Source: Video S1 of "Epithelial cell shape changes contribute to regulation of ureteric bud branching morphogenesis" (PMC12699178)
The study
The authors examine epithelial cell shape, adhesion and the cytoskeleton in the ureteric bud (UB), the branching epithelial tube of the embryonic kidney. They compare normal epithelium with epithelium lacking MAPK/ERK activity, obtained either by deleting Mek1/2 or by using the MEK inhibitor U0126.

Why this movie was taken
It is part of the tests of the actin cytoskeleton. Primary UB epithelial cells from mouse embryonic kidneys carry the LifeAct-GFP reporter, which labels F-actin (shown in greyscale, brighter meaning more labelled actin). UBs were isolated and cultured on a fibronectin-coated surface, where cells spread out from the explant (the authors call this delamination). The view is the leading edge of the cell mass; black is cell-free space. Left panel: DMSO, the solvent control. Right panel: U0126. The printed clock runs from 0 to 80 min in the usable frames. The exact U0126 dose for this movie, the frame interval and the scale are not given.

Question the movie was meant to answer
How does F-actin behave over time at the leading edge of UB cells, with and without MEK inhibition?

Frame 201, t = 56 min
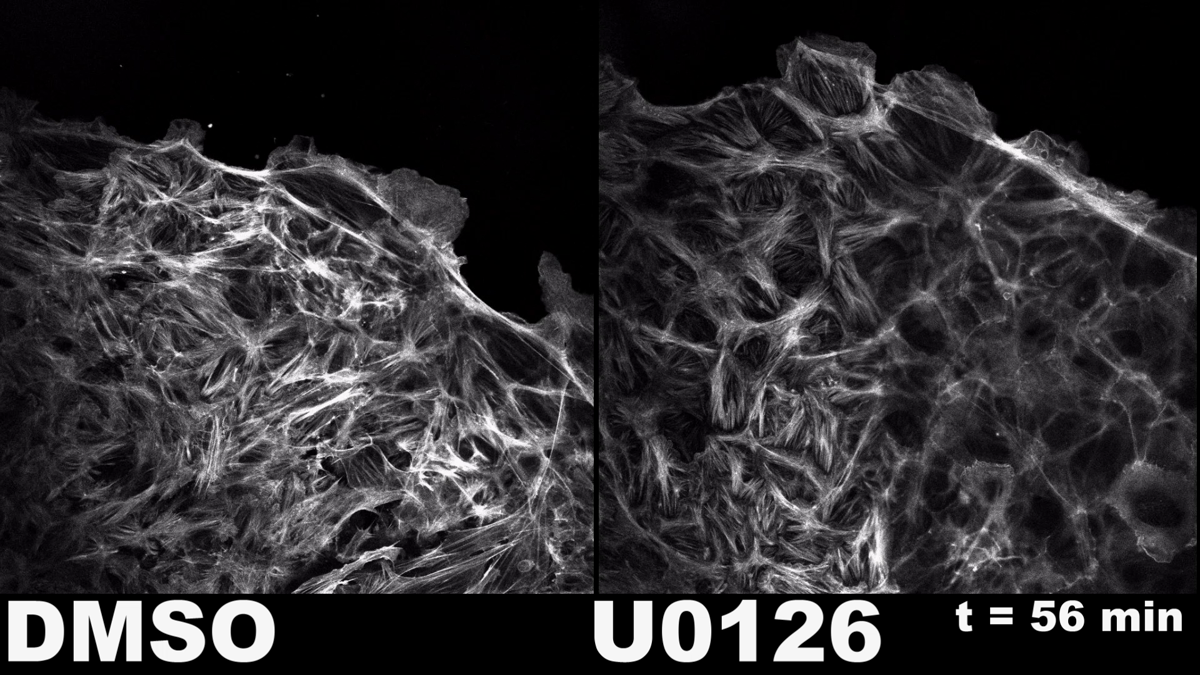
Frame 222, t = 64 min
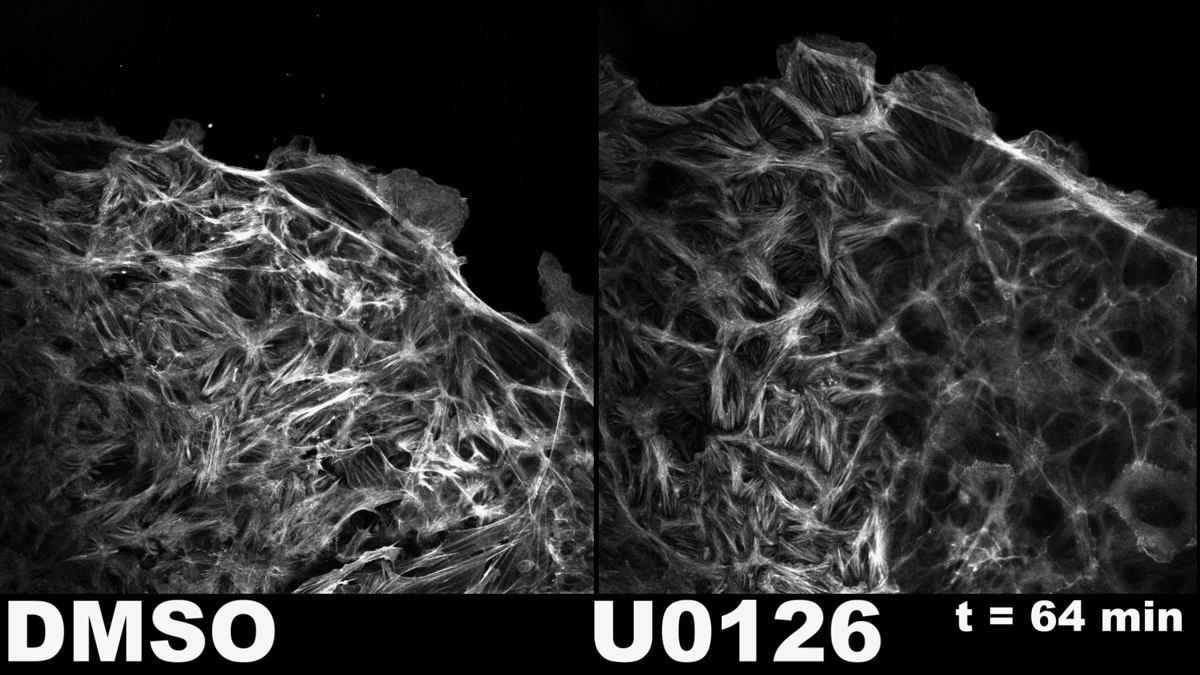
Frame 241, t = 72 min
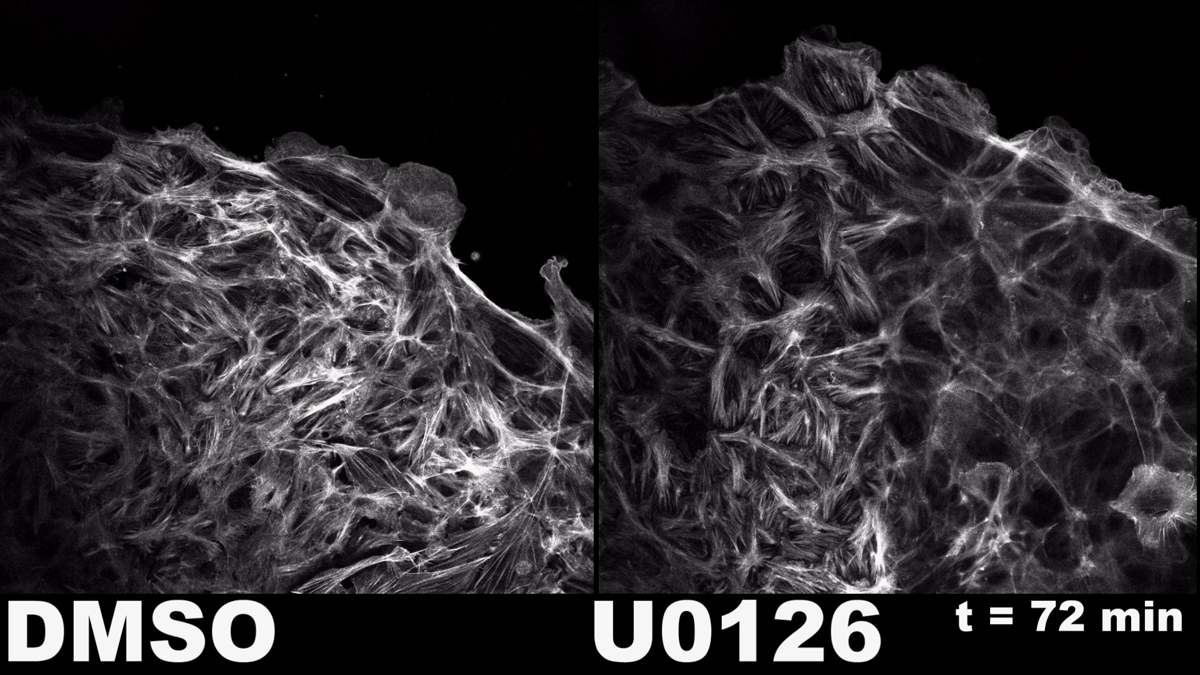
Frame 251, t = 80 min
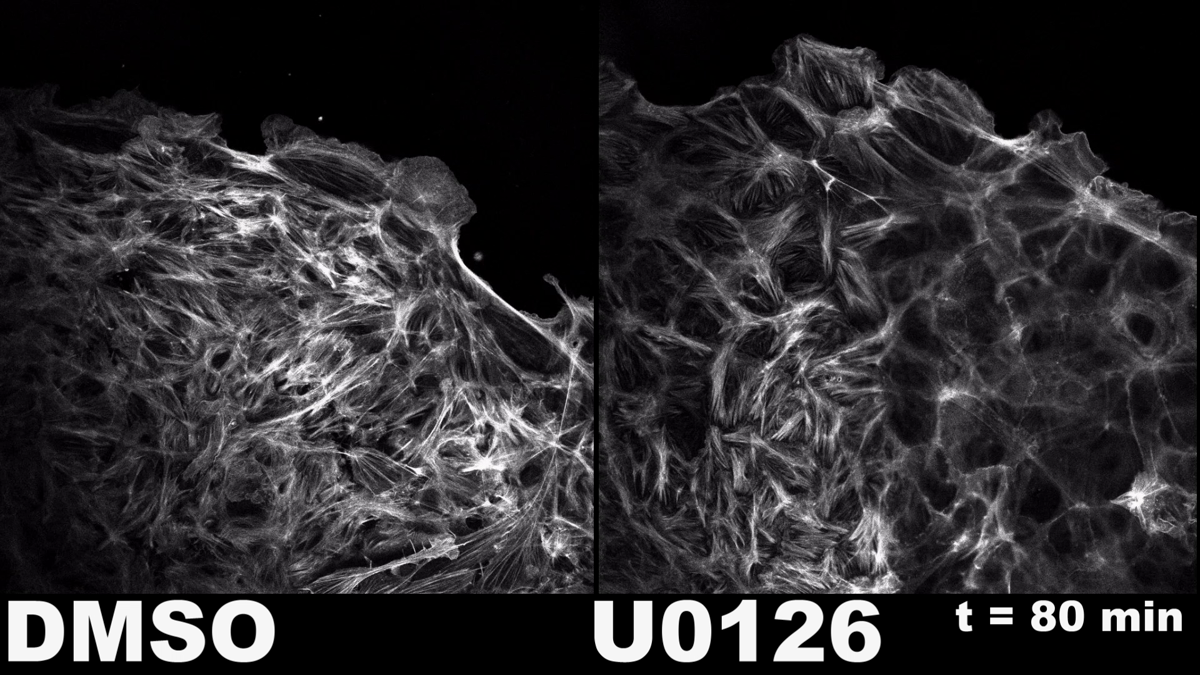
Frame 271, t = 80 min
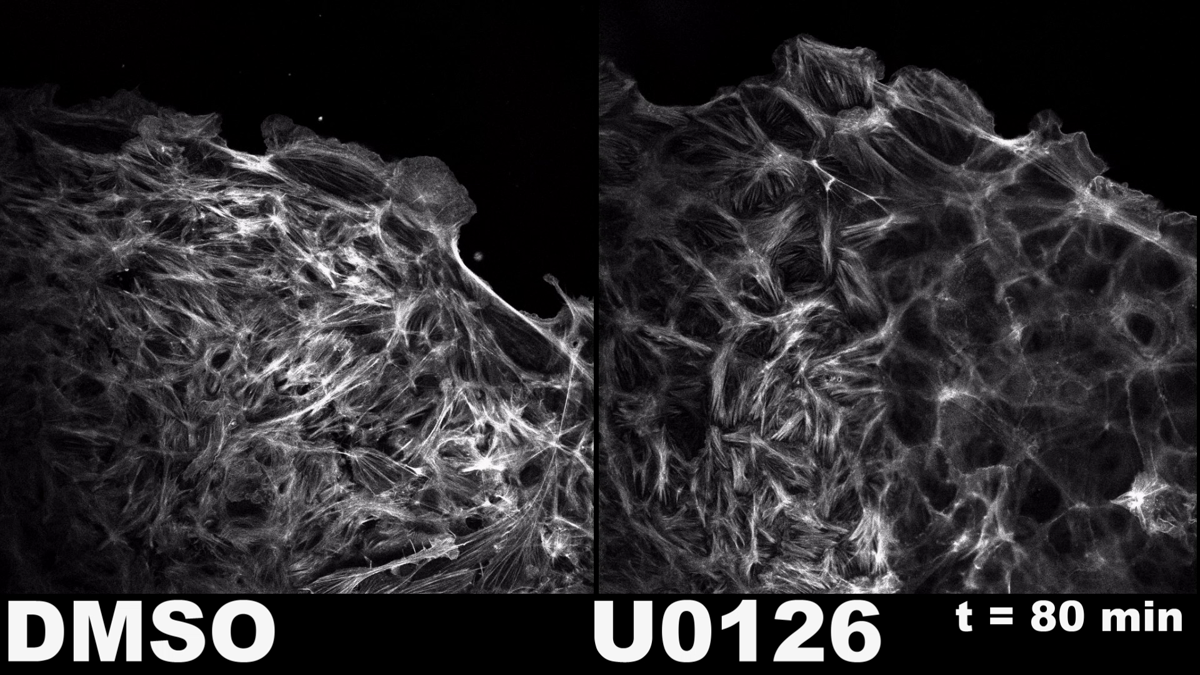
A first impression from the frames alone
A wide, ruffled cell becomes a spiky star and then a compact actin-rich cluster: possible mitotic rounding or extrusion. Seen: a wide cell with a scalloped, actin-rich rim and dark centre appears at 64 min, is a smaller bright star with pointed edges at 72 min, and a compact shrinking cluster at 80 min and later. Known: cells that round for mitosis shrink in area and leave actin-containing retraction fibres, and ureteric bud cells are known to leave the epithelial layer to divide and then reinsert. Inference: entry to mitosis is an option the earlier notes did not consider; extrusion, death or withdrawal of an overlying cell also fit. No division is seen before the movie ends.

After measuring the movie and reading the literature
One spread cell contracts into a bright clump
In kidney-duct cells given a MEK blocker, one wide cell pulls in over about 24 minutes into a bright spiky star and then an actin-rich clump, and the movie cannot decide whether it is being pushed out, dying, simply retracting or preparing to divide.

What would decide this event - a nuclear label, a caspase sensor, z-stacks, a wider field, later time points - is absent, so its cause stays open. What is seen is one cell, in one U0126 field, at four time points; about 30 dark centres in the surrounding zone give a rough scale.

The sequence is real. At the right image border, a wide cell with a ruffled rim and dark centre becomes distinct at 64 min. At 72 min it is a bright star with radial fibres, at 80 min it has an off-centre actin focus, and at 88 min it is a wrinkled clump. The file holds 12 separate images at 8-min steps; the final one still reads 80 min. Visible area falls from 6249 to 2379 pixels and mean brightness doubles. The border cuts the cell throughout, but its height also falls, from 103 to 56 pixels. Summed label doubles at the first step and then falls, so compaction alone does not explain the star: either actin assembles or the cell rises into focus. The surroundings stay equally sharp, while the cell itself sharpens, so a rise of this one cell is possible.

Contraction as in extrusion, death or detachment fits best (about 0.5). Sharp shrinkage is a standard sign of extrusion, and neighbour flow turns inward in the last two steps, though that measurement includes the cell's own moving edge. Against it, no actin ring stands out around the cell and no expulsion is filmed. A living overlying cell that retracts or leaves the field is a serious rival (0.25).

Mitotic rounding (0.17) is less likely but not excluded. The off-centre focus, the wrinkled body and the absence of a furrow or pair speak against it. Its circularity and solidity recover at the end, its elongation was measured on a truncated outline, ureteric bud cells without Mek1/2 still enter mitosis, and MEK inhibitor can interfere with rounding. I identified no dividing cell for comparison.

The paper does not mention the event: the video is cited for leading-edge actin dynamics, and Figs 9-12 do not show it. Dying epithelial cells were very sporadic in both Mek1/2-null and control ureteric bud, so one cell cannot implicate the drug. I saw no equally complete case in the single DMSO field, where crowding makes absence weak evidence. This is a well-measured single example of a familiar kind of event, with its cause undecided.

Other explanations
(1) Living overlying or migrating cell that retracts or moves out of view, about 0.25. For: free ruffled rim, cut by image edge, left tip moves from x 1110 to 1135 between 80 and 88 min. Against: height also halves and the dark centre goes. (2) Mitotic rounding, about 0.17. For: area loss, spikes like retraction fibres, loss of dark centre, circularity and solidity recovering at 88 min; UB cells without Mek1/2 still enter mitosis. Against: off-centre actin focus, wrinkled body, no furrow or pair after 24 min. The rise in aspect ratio is weak evidence because the outline is truncated; MEK inhibitor is reported to interfere with mitotic rounding in MCF10A, so imperfect rounding does not exclude it. No dividing cell was identified in either panel, so there is no internal example of what mitosis looks like in this plane. (3) Focus change of this cell alone, about 0.08. For: its internal sharpness rises. Against: surroundings steady, and focus does not explain the drawn-in margins.

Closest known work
Nearest: PMC7810754 (passages opened), apoptotic extrusion in MDCK sheets. Same: sharp shrinkage of one cell within an epithelial sheet. Differs: laser-induced, caspase-marked, with neighbour lamellipodia and actin cables shown. Left as new here: only one unmarked example in a MEK-inhibited primary UB culture, with radial spikes in the shrinking cell. PMC8860846 (passages opened): review; EGFR/ERK loss promotes apoptotic extrusion in compacted fly tissue, ERK pulses protect neighbours. PMC7614879 (opened): LifeAct MCF10A, mitotic rounding with actin-rich retraction fibres; near-spherical control cells. PMC3945187 (opened): same tissue and pathway; E12.5 mitotic index normal without Mek1/2 (pHH3 nearly absent by E14.5), caspase-3-positive cells very sporadic in control and mutant; no live actin. PMC4760680 (opened): mitosis-associated dispersal through the lumen in UB tips. PMC3926506 not openable. PMC12752489 abstract only: Ras-driven extrusion needs ERK phosphorylation, the opposite direction.

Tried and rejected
Threshold segmentation failed on the dim rim at 64 min; hand outlines with a 3-px tolerance replaced it. Whole-field focus step and drift rejected. Pure compaction of a fixed amount of label rejected for 64-72 min, since summed signal doubles; it falls afterwards. My first claim that this was the largest brightening in either panel was withdrawn: the first scan was inflated at the crop edge and the edge-safe scan puts it second. Ring test gave no distinct neighbour ring; flow test was suggestive but confounded. Blob scan cannot count events across conditions. Search for LifeAct movies of primary UB cells gave no match.

